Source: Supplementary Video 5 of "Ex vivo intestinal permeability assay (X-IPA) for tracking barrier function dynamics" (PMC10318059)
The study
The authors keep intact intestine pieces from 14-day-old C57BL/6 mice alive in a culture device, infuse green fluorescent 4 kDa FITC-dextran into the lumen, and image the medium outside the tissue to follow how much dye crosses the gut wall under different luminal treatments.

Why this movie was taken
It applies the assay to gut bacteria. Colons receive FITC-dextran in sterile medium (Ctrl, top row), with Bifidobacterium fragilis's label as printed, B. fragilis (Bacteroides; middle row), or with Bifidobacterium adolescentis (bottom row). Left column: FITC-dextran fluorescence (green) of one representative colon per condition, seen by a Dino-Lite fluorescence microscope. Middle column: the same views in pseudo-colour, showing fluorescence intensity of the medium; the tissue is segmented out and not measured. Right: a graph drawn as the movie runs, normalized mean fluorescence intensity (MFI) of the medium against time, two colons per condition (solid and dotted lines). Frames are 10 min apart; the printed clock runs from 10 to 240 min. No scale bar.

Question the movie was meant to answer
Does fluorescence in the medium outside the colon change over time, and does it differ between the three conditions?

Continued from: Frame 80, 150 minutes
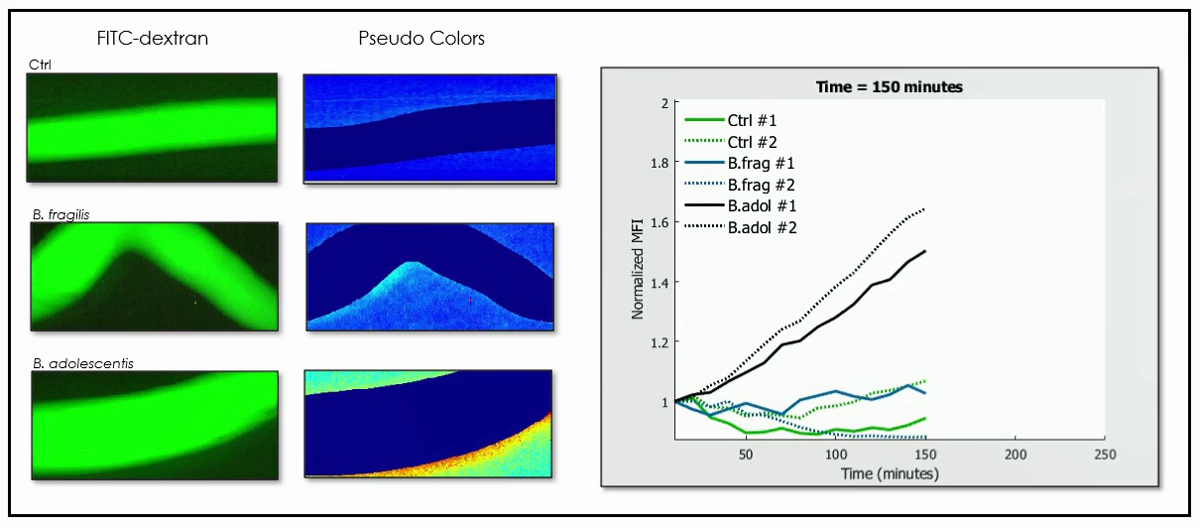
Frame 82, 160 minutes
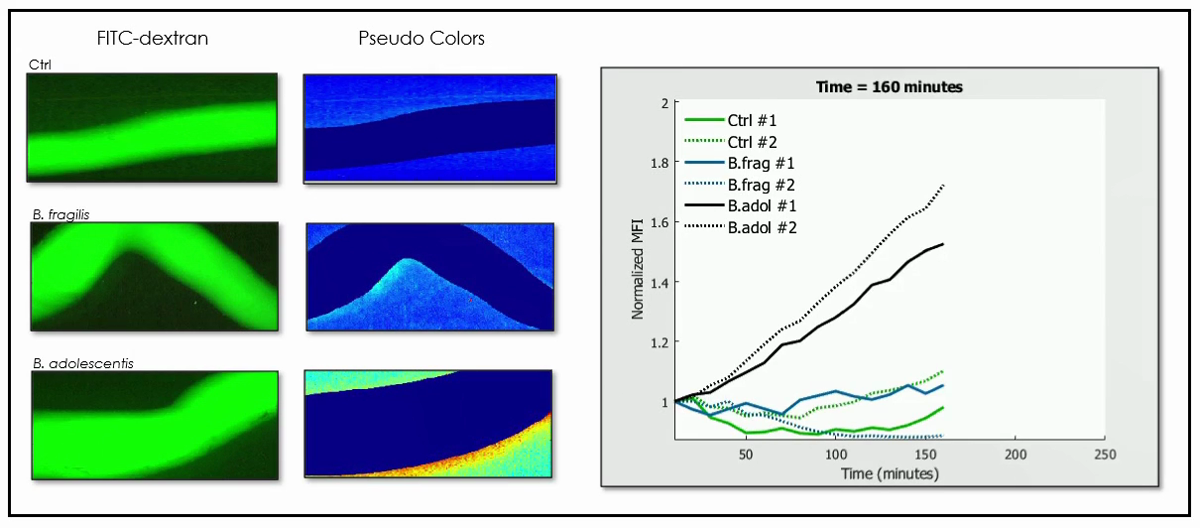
The imaged B. adolescentis colon bends sharply, its smooth curve becoming a distinct elbow where one limb swings away from the other, and the tube beside the elbow narrows by roughly a fifth. Longitudinal-muscle shortening on one side with circular contraction next to it could do this; a passive slip would bend the tube but less easily narrow it, though rolling remains possible. No plume leaves the elbow, and its pseudo-colour outline still shows the old curve, so the bend may not yet have entered the measurement.

The B. adolescentis colons keep passing tracer outward, to about 1.53 and 1.72. Colon #2 gains about 0.07 after its smaller step, so that slowdown was probably noise, and the dextran gradient shows no sign of running down.

The control colon bends gently into the shape its outline already had at 150 minutes. A sterile colon therefore moves too, so bending is not peculiar to tubes carrying bacteria. Both controls climb again, to about 0.98 and 1.10, making slow baseline leakage more plausible, though drift remains possible. The B. fragilis colon holds its bend, with traces near 1.05 and 0.89.

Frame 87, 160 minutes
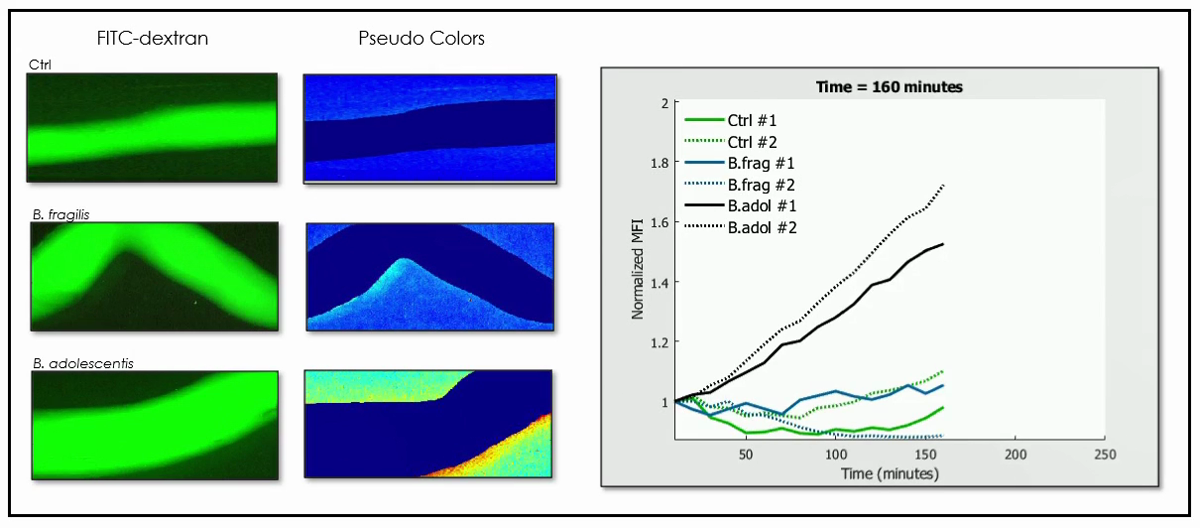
The imaged B. adolescentis colon straightens its elbow back into a smooth curve and regains most of the width it lost there, so both the bend and the narrowing were reversible. Relaxing muscle would explain this better than a one-way passive slip, though elastic recoil or a shift in luminal fluid could also return the tube. No plume follows the bending or release, so neither visibly tore the wall.

The pseudo-colour outline now takes on the elbow just as the raw tube loses it. Medium beside the outer margin remains brighter than medium farther away, as expected for dye leaving the serosa, but also for tissue glow. With the clock and all six traces unchanged, there is no new permeability measurement, and any step in the next B. adolescentis reading could partly reflect the changed sampling area.

The B. fragilis colon sharpens its third bend slightly, its neck narrowing and dimming as if dye is being displaced or the tube flattened. The control straightens a little while one of its limbs narrows slightly.

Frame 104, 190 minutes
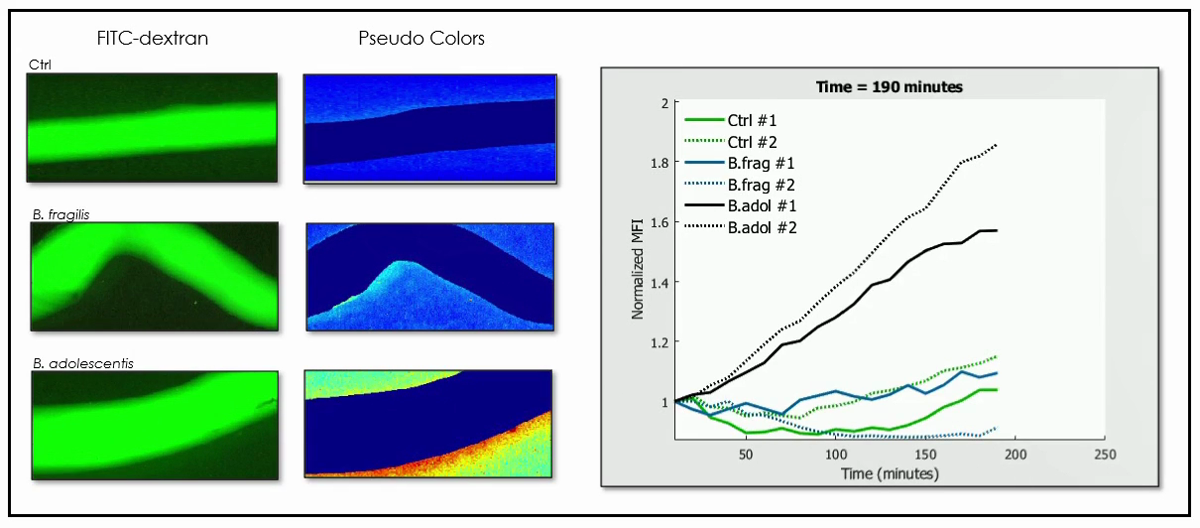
The B. adolescentis colons still pass tracer outward, but their rates separate. Colon #2 reaches about 1.86, while colon #1 moves in small steps and pauses to only about 1.57. Colon #1 gains about 0.05 in 30 minutes, no more than either control, so its excess leak has slowed for now. A shrinking dextran gradient, partial barrier recovery or a changed sampling area could explain this, and my earlier view that the gradient showed no sign of running down is less secure for this colon. The imaged colon also narrows by about a tenth, perhaps through circular-muscle tone or loss of luminal fluid.

Both controls climb, to about 1.04 and 1.15, and B. fragilis to about 1.09 and 0.91. A late rise in all groups, smallest in B. fragilis #2, fits slow baseline leakage as the tissue ages ex vivo, though drift remains possible.

The B. fragilis bend rounds and its neck brightens, suggesting gradual muscle relaxation and refilling. The control straightens. A dark line slides further into view along the B. adolescentis colon's outer edge. It resembles the dark branching marks on this colon at 10 minutes, so it is probably a small serosal vessel or a tag of mesentery; no plume leaves it.

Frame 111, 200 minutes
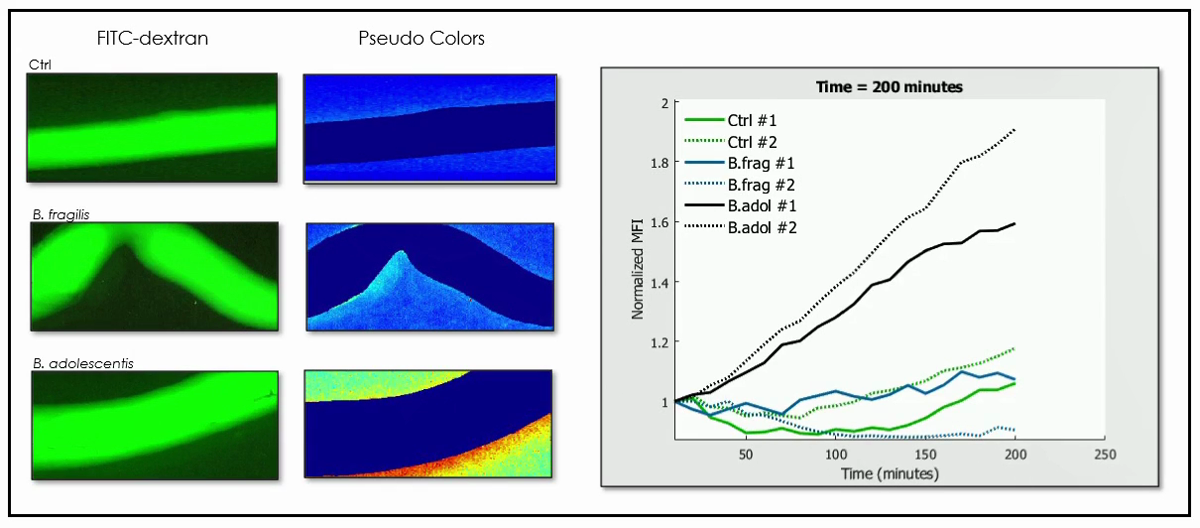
The B. fragilis colon pinches at its bend again, so the relaxation I noted at 190 minutes was short-lived. The neck narrows and dims between one image and the next, while both limbs keep bright, rounded ends and the far limb bulges just beyond it. Dye-filled fluid has probably been pushed from the neck into the limbs, as circular-muscle contraction would do, although a kink could flatten the tube in the same way; the outer side of the neck is out of view, so a two-sided squeeze cannot be confirmed. No plume follows, and B. fragilis #1 and #2 dip to about 1.07 and 0.90.

The B. adolescentis colons remain unequal: #2 rises to about 1.91, while #1 resumes only slowly, to about 1.59. That gain of roughly 0.02 matches the controls, now near 1.06 and 1.18, so #1 still shows little excess leak. The dark strand stays at the imaged colon's edge as the tube shifts, suggesting it is attached to the wall.

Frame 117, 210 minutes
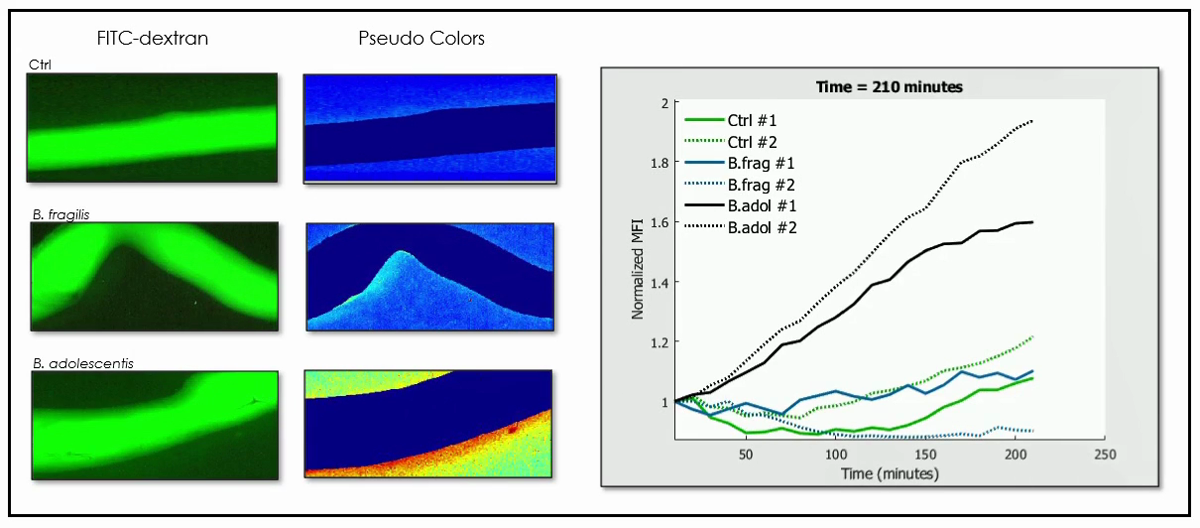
The imaged B. adolescentis colon abruptly narrows by roughly a fifth along one stretch while the neighbouring limb stays wide, leaving a step on its inner-bend side. Circular-muscle contraction probably pushes dye-filled fluid toward the wider limb, although bending or rolling could contribute because the outer margin changes less. The dark strand moves along the tube with the wall and shows a branched end, which supports an attached vessel or mesenteric tag and suggests some lengthwise shortening or sliding. No raw plume leaves the step. A small bright spot beside the outer margin in pseudo-colour stays compact, so it may be a dye-stained fragment of outer tissue rather than a spreading leak.

The B. fragilis colon partly releases its pinch: the neck brightens and rounds as dye returns, again suggesting muscle relaxation and refilling.

B. adolescentis #1 nearly stalls at about 1.60, and #2 reaches about 1.94, its step now no larger than control #2's rise to 1.21. Their excess is therefore mostly earlier accumulation, perhaps as the gradient shrinks, though one interval is weak evidence. Control #1 reaches 1.08; B. fragilis stands near 1.10 and 0.90.

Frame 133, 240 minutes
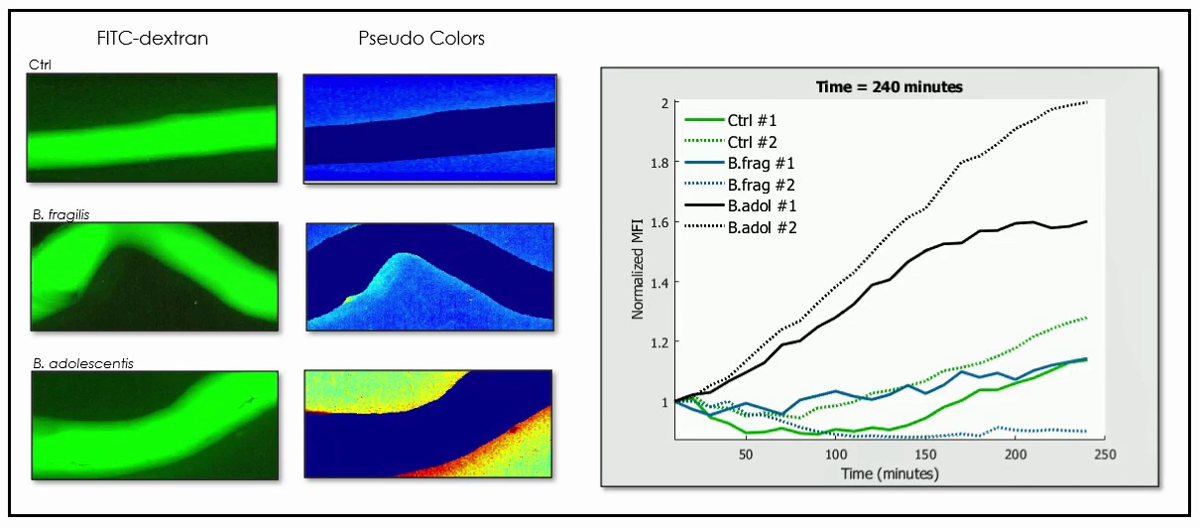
The B. adolescentis colons have almost stopped gaining on the others: #2's steps shrink to about 0.01 as it reaches 2.0, and #1 dips before returning to 1.60, while both controls gain about 0.06-0.07, to 1.14 and 1.28. This strengthens the view that their excess leak came mainly earlier. A falling dextran gradient, partial barrier recovery or changed sampling could explain the slowing.

The imaged B. adolescentis colon partly releases its narrowed stretch by 230 minutes, then curves sharply again by 240. The attached strand travels with the wall, and no plume follows, so probable muscle activity persists without visible rupture.

The B. fragilis colon keeps its bend while its far limb slims further, having lost about a fifth of its width since 120 minutes; sustained muscle tone or loss of luminal fluid could do this. A bright patch grows at its near limb's inner margin, probably dim tissue escaping the mask, while its traces end near 1.14 and 0.90, showing no added leak over controls.

Both B. adolescentis colons thus end with the largest relative rise, consistent with greater wall permeability, but two colons per condition cannot establish the junctional mechanism.

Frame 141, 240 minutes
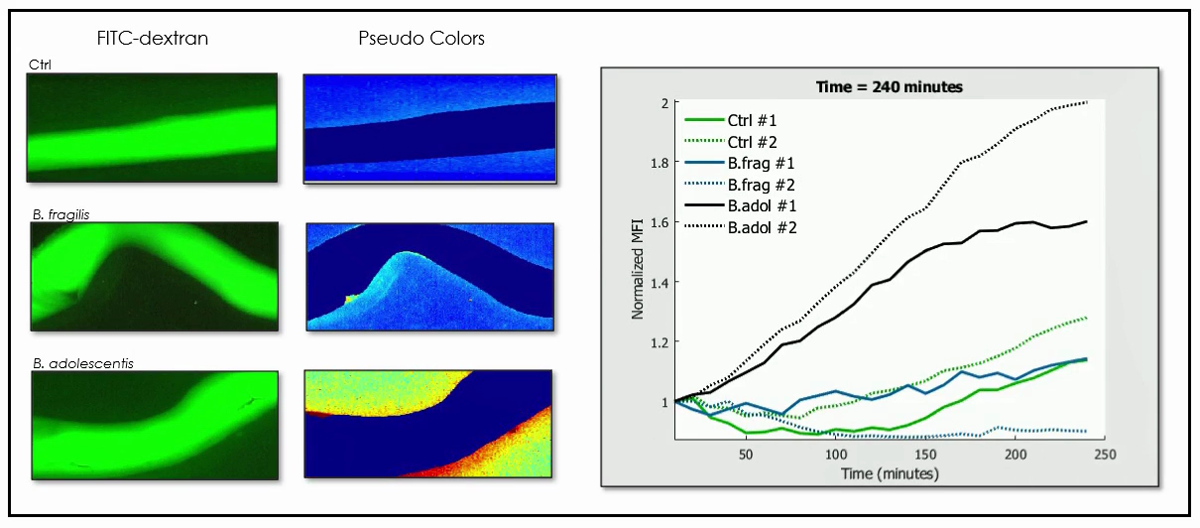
The colons add no new permeability information here: the clock stays at 240 minutes and all six traces are unchanged. The tracer is still mostly held inside each tube, and no plume leaves any wall.

The B. fragilis colon keeps its open third bend, its neck only slightly dimmer, so this posture is probably sustained muscle shortening or a passive kink rather than a full new contraction. The bright patch at its near limb's inner margin stays compact. It lies where the raw view shows a small, dim-edged crease in the limb, which supports tissue escaping the mask rather than dye leaking locally.

The B. adolescentis colon holds its curve with the dark strand still on its wall, and medium beside its outer margin remains brightest in pseudo-colour. That fits dye accumulated from earlier leakage, with tissue glow still possible. The control shifts only slightly, too little to separate weak muscle activity from settling.

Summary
Each mouse colon holds FITC-dextran inside an epithelial tube. Tight junctions, mucus and the outer wall layers limit its escape, so rising fluorescence outside should report passage across the whole wall. All three imaged segments stay dye-filled and none releases a plume, so any leak is diffuse.

Medium around both B. adolescentis colons rises from about 30 minutes, to 1.13 and 1.19 at 60, 1.33 and 1.43 at 110, and 1.57 and 1.86 at 190. The rise then slows, ending near 1.60 and 2.0. Controls dip early, then climb to 1.14 and 1.28, perhaps from baseline leakage or drift; sterile colons in the study's 8-hour EGTA movie also climb, more than twofold. The B. fragilis colons end apart, at 1.14 and 0.90.

The tubes also move. The B. fragilis segment kinks by 50 and 90-100 minutes, reopens by 60 and 110, then stays bent from 120. The B. adolescentis segment bends at 160 and narrows at 210, releasing each time, and the control bends gently from about 150. Muscle activity probably causes this, and the wall survives without visible rupture.

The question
Partly. Fluorescence outside the colon does change, and both B. adolescentis colons separate clearly from the other four. The graph shows this at 60, 110, 190 and 240 minutes. In pseudo-colour, medium well away from the imaged B. adolescentis wall roughly doubles on both sides, so glow at the tissue edge cannot be the main cause. B. fragilis shows no consistent increase over control: one replicate ends level with the lower control and the other below both.

Greater wall permeability with B. adolescentis is the simplest reading. In other work a B. adolescentis strain partly restored junction proteins in inflamed mouse colon (PMC11794259), so the effect may depend on strain, dose or tissue. There are only two colons per condition, and moving masks and drift affect the signal. The imaged control's medium ends slightly dimmer than it began although both control traces end higher, so the pictures do not fully reproduce the measurement. Falls below 1 cannot show a tighter barrier. The movie reveals neither the route across the wall nor any junction change.

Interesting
1. The B. adolescentis rise slows after about 150 minutes in #1 and 170-220 in #2 while controls still climb. The dextran gradient may be shrinking or the barrier partly recovering. I am fairly sure of the slowing, unsure of its cause. Measuring dextran in lumen and medium, and adding a second tracer late, would separate these.

2. The imaged B. adolescentis colon is below saturation at 10 minutes but saturated along nearly its whole core by 60, while the other two tubes start full. Late filling, or dye soaking into the wall, could lower its starting value and exaggerate its relative rise. Confidence is moderate, and only one replicate is visible. Calibrated medium samples and normalization after filling would test it.

3. The B. fragilis colon repeatedly bends and releases, with its neck dimming at 100 and 200 minutes, and its far limb slims by about a fifth after 120; the B. adolescentis tube and part of the control slim too. Contraction or fluid loss may alter local pressure or leakage. Confidence in muscle activity is moderate, but low in any bacterial effect, since sterile colons move as well. Faster imaging with pressure recording, a muscle relaxant such as nicardipine, and more colons would test both.

